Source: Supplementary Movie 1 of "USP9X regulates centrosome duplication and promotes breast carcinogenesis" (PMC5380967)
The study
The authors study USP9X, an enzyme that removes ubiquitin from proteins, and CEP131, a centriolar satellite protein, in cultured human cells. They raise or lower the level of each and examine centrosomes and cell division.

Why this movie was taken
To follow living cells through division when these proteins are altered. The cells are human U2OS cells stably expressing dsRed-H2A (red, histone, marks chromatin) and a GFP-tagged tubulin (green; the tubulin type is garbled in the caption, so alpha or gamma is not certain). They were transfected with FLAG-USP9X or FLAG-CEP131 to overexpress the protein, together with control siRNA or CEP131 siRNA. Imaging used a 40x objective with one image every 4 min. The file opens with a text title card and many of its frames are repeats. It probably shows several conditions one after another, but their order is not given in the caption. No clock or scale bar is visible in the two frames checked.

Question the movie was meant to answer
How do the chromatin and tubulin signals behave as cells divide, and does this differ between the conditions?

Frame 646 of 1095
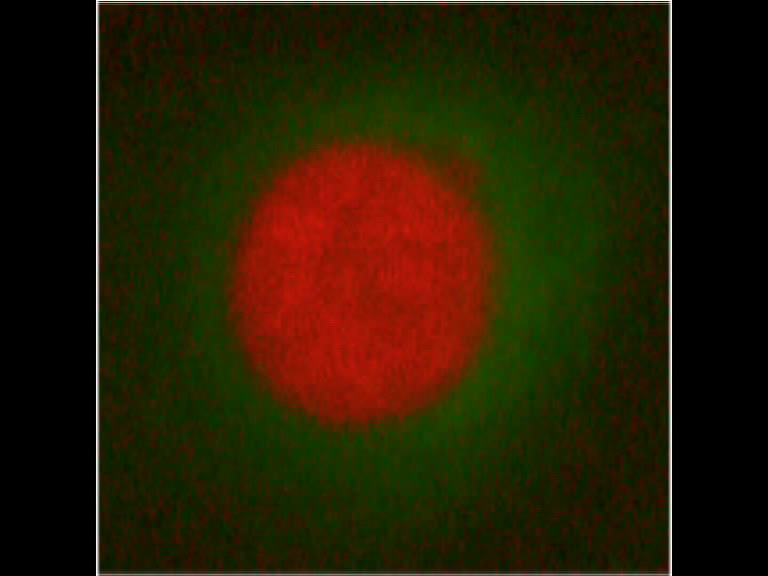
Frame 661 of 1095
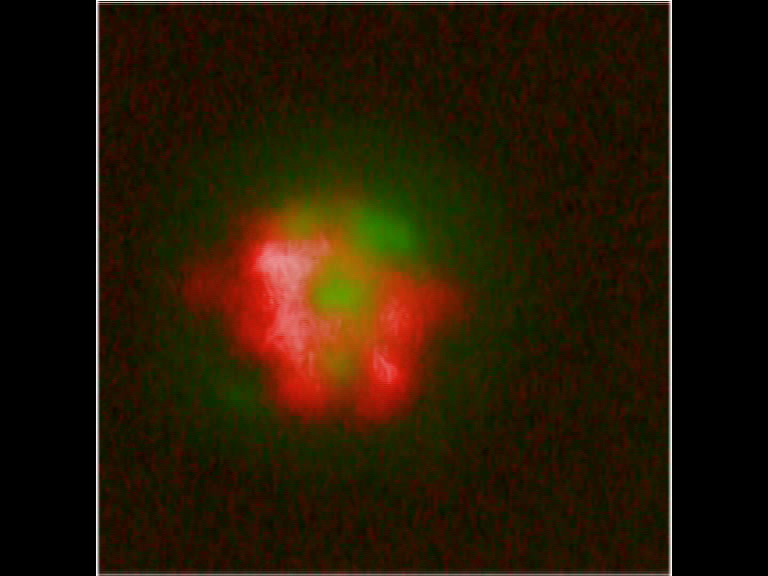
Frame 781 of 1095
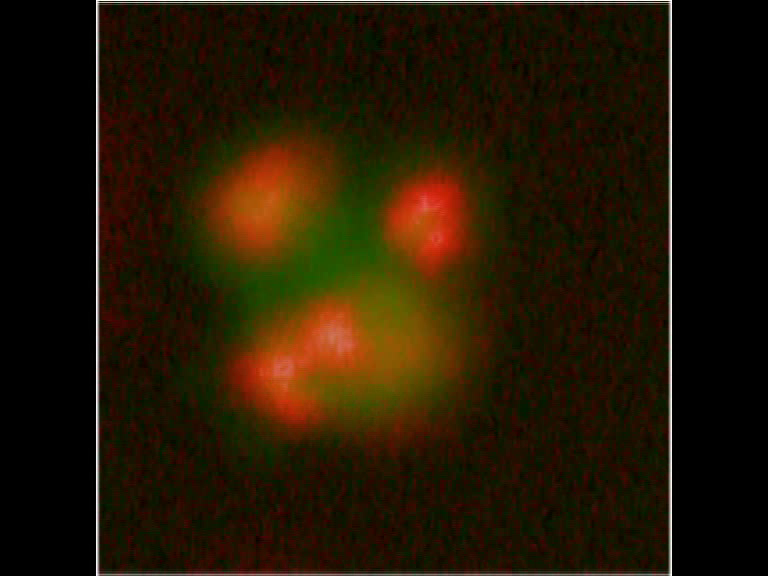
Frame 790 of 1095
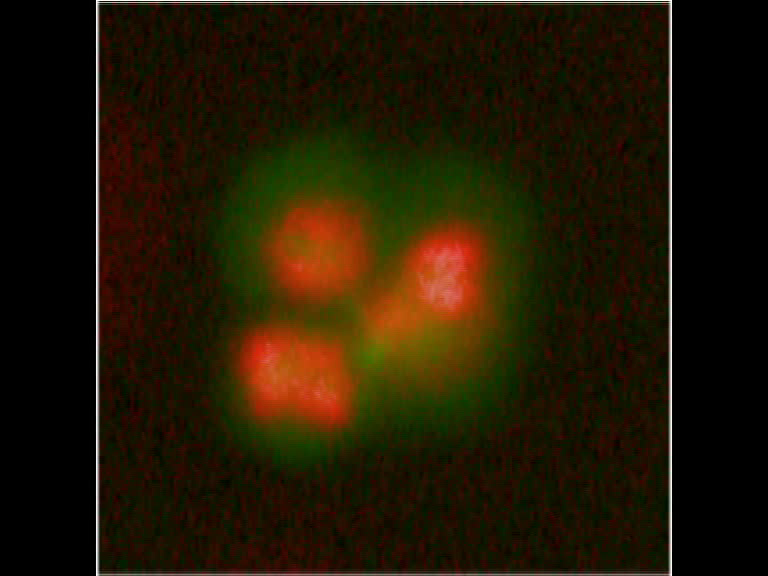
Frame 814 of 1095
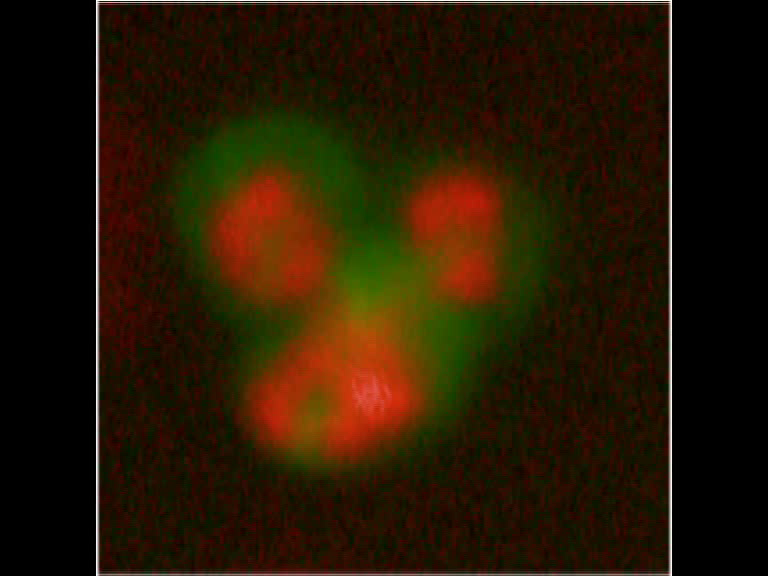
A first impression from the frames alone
Poles may cluster and then separate again before anaphase. A tubulin focus is elongated at 687 and 718 and is a single compact bright spot at 749, with chromatin curving around it. At 781 the chromatin is nevertheless in at least three and probably four sets, more than the clearly resolved poles at 749. Surplus centrosomes in cancer cells are known to cluster into two poles to allow bipolar division. Here clustering, if real, was partial or reversible and did not rescue the division. A pole seen end-on after spindle tilt would look the same.

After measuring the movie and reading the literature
A double spindle pole becomes one compact spot
In one cell with extra CEP131, a two-lobed spindle pole shrank to a single-pole-sized spot before the cell split at least three ways; that it then opened up again is not supported, and a flat movie cannot tell merging from tilting.

Cells with extra centrosomes often start mitosis with surplus poles and may pull them together. The first reader proposed that, in one CEP131-overexpressing cell, poles clustered and then separated again before anaphase. The second half does not survive its control, and the first half has no unique explanation.

Images are 4 min apart, each held for eight file frames. Chromatin drawn in white leaks into green, so tubulin was measured as green minus blue. The lower tubulin mass fits as two lobes 40-48 px apart in six of six images from 699 to 739, then as one spot at 747, where the two-spot separation falls to 24 px. It reads 35, 41 and 30 px in the three later images. The same fit on poles taken as single returns 32-38 px in the control cell, 27-37 px on this cell's own upper-left pole and mostly 19-39 px in the USP9X cell. Only one of three later images passes that range, by 2 px. A loss of the two-lobed shape is therefore seen; its return is not established.

The finding also undercounted poles. A third, weak focus is present in nine of nine images from 707 to 771. Three chromatin sets are clear after anaphase, with a possible fourth out of focus.

Why did the lobes become one? Chromatin turned from a bar into a Y around the pole at the same time, and other pole distances changed too. One USP9X cell likewise lost a visible pole just before dividing three ways. These favour tilt. Against it, two of two bipolar cells kept nearly constant pole spacing once their spindles had formed, and summed tubulin fell by about a third after 755. A rigid-body fit could not decide, since simulated clustering fitted equally well. I put tilt at 50%, lasting coalescence at 25%, a single broad pole at 18%, and coalescence with re-separation at 7%. The decisive test, 3D centrosome tracking, cannot be run on this file.

The paper prints this cell in Supplementary Fig. 7a and counts multipolar mitoses, and no passage found discusses pole movement. The nearest known result is a fixed tripolar spindle with two loosely clustered centrosomes on one pole (PMC3208627); pole coalescence before anaphase is argued in PMC2719800, and 3D tracking was done in PMC7271317. What would remain as new is a time course in one cell, cause untested, with no link to CEP131 shown.

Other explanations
(1) Real partial coalescence of two neighbouring poles, kept until anaphase: about 25%. For: separation falls from 40-48 to 24 px and afterwards stays within or close to the single-pole range; the bipolar cells tilt little. Against: chromatin geometry changes at the same time; possible fourth chromatin set.
(2) Real coalescence then re-separation (first reader's headline): about 7%. For: 24 to 41 px from 747 to 763, possible fourth set. Against: only 1 of 3 later images exceeds the usual single-pole range and the last, 771, reads 30 px.
(3) One broad pole plus microtubule bundles, or chromatin cutting into the green mass: about 18%. For: tubulin does not mark centrosomes; the fit splits even single poles into two spots 19-39 px apart, and residuals are large. Against: 6 of 6 early images exceed that range, and two spots fit far better than one (rms about 11 vs 21-24 in 5 of the 6).
Focus change alone: unlikely; chromatin sharpness is 0.030-0.035 for 691-755 with no dip at 747. It does fall to 0.029 at 763 and 0.025 at 779, so late images are less reliable.

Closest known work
Nearest: PMC3208627 (passages opened), fixed tetraploid cells including a tripolar spindle with two centrosomes loosely clustered on one pole. Same configuration as one reading here; left as new would be only the time course, in one cell, with the cause unproven.
PMC2719800 (passages opened): multipolar prometaphase spindles coalesce to bipolar before anaphase; here division stays multipolar.
PMC7271317 (passages opened): 3D trajectories and distances of extra centrosomes with centrin-GFP, the measurement needed here.
PMC6422193 (passages opened): with extra centrosomes about 85% exit bipolar, the rest multipolar.
PMC11287020 (passages opened): kinesin balance sets clustering in tetraploid cells.
PMC12121739 (passages opened): scores a minor pole in another focal plane, the same projection hazard.
PMC6662699 (passages opened): CEP131 overexpression in U2OS gives one or two extra centrosomes.
None of the passages read describes clustering then re-separation before multipolar anaphase; eight searches did not surface one. Whole papers were not read.

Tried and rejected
Re-separation at 755-771, which I accepted in the first version: withdrawn after the single-pole control. Raw green channel: chromatin leaks in. Peak counting alone: chromatin shadows make false peaks. Rigid-rotation fit: no power. Focus jump at 747: not supported. Two-spot fit: absolute values depend on sigma and window, but 747 is the minimum in every setting.

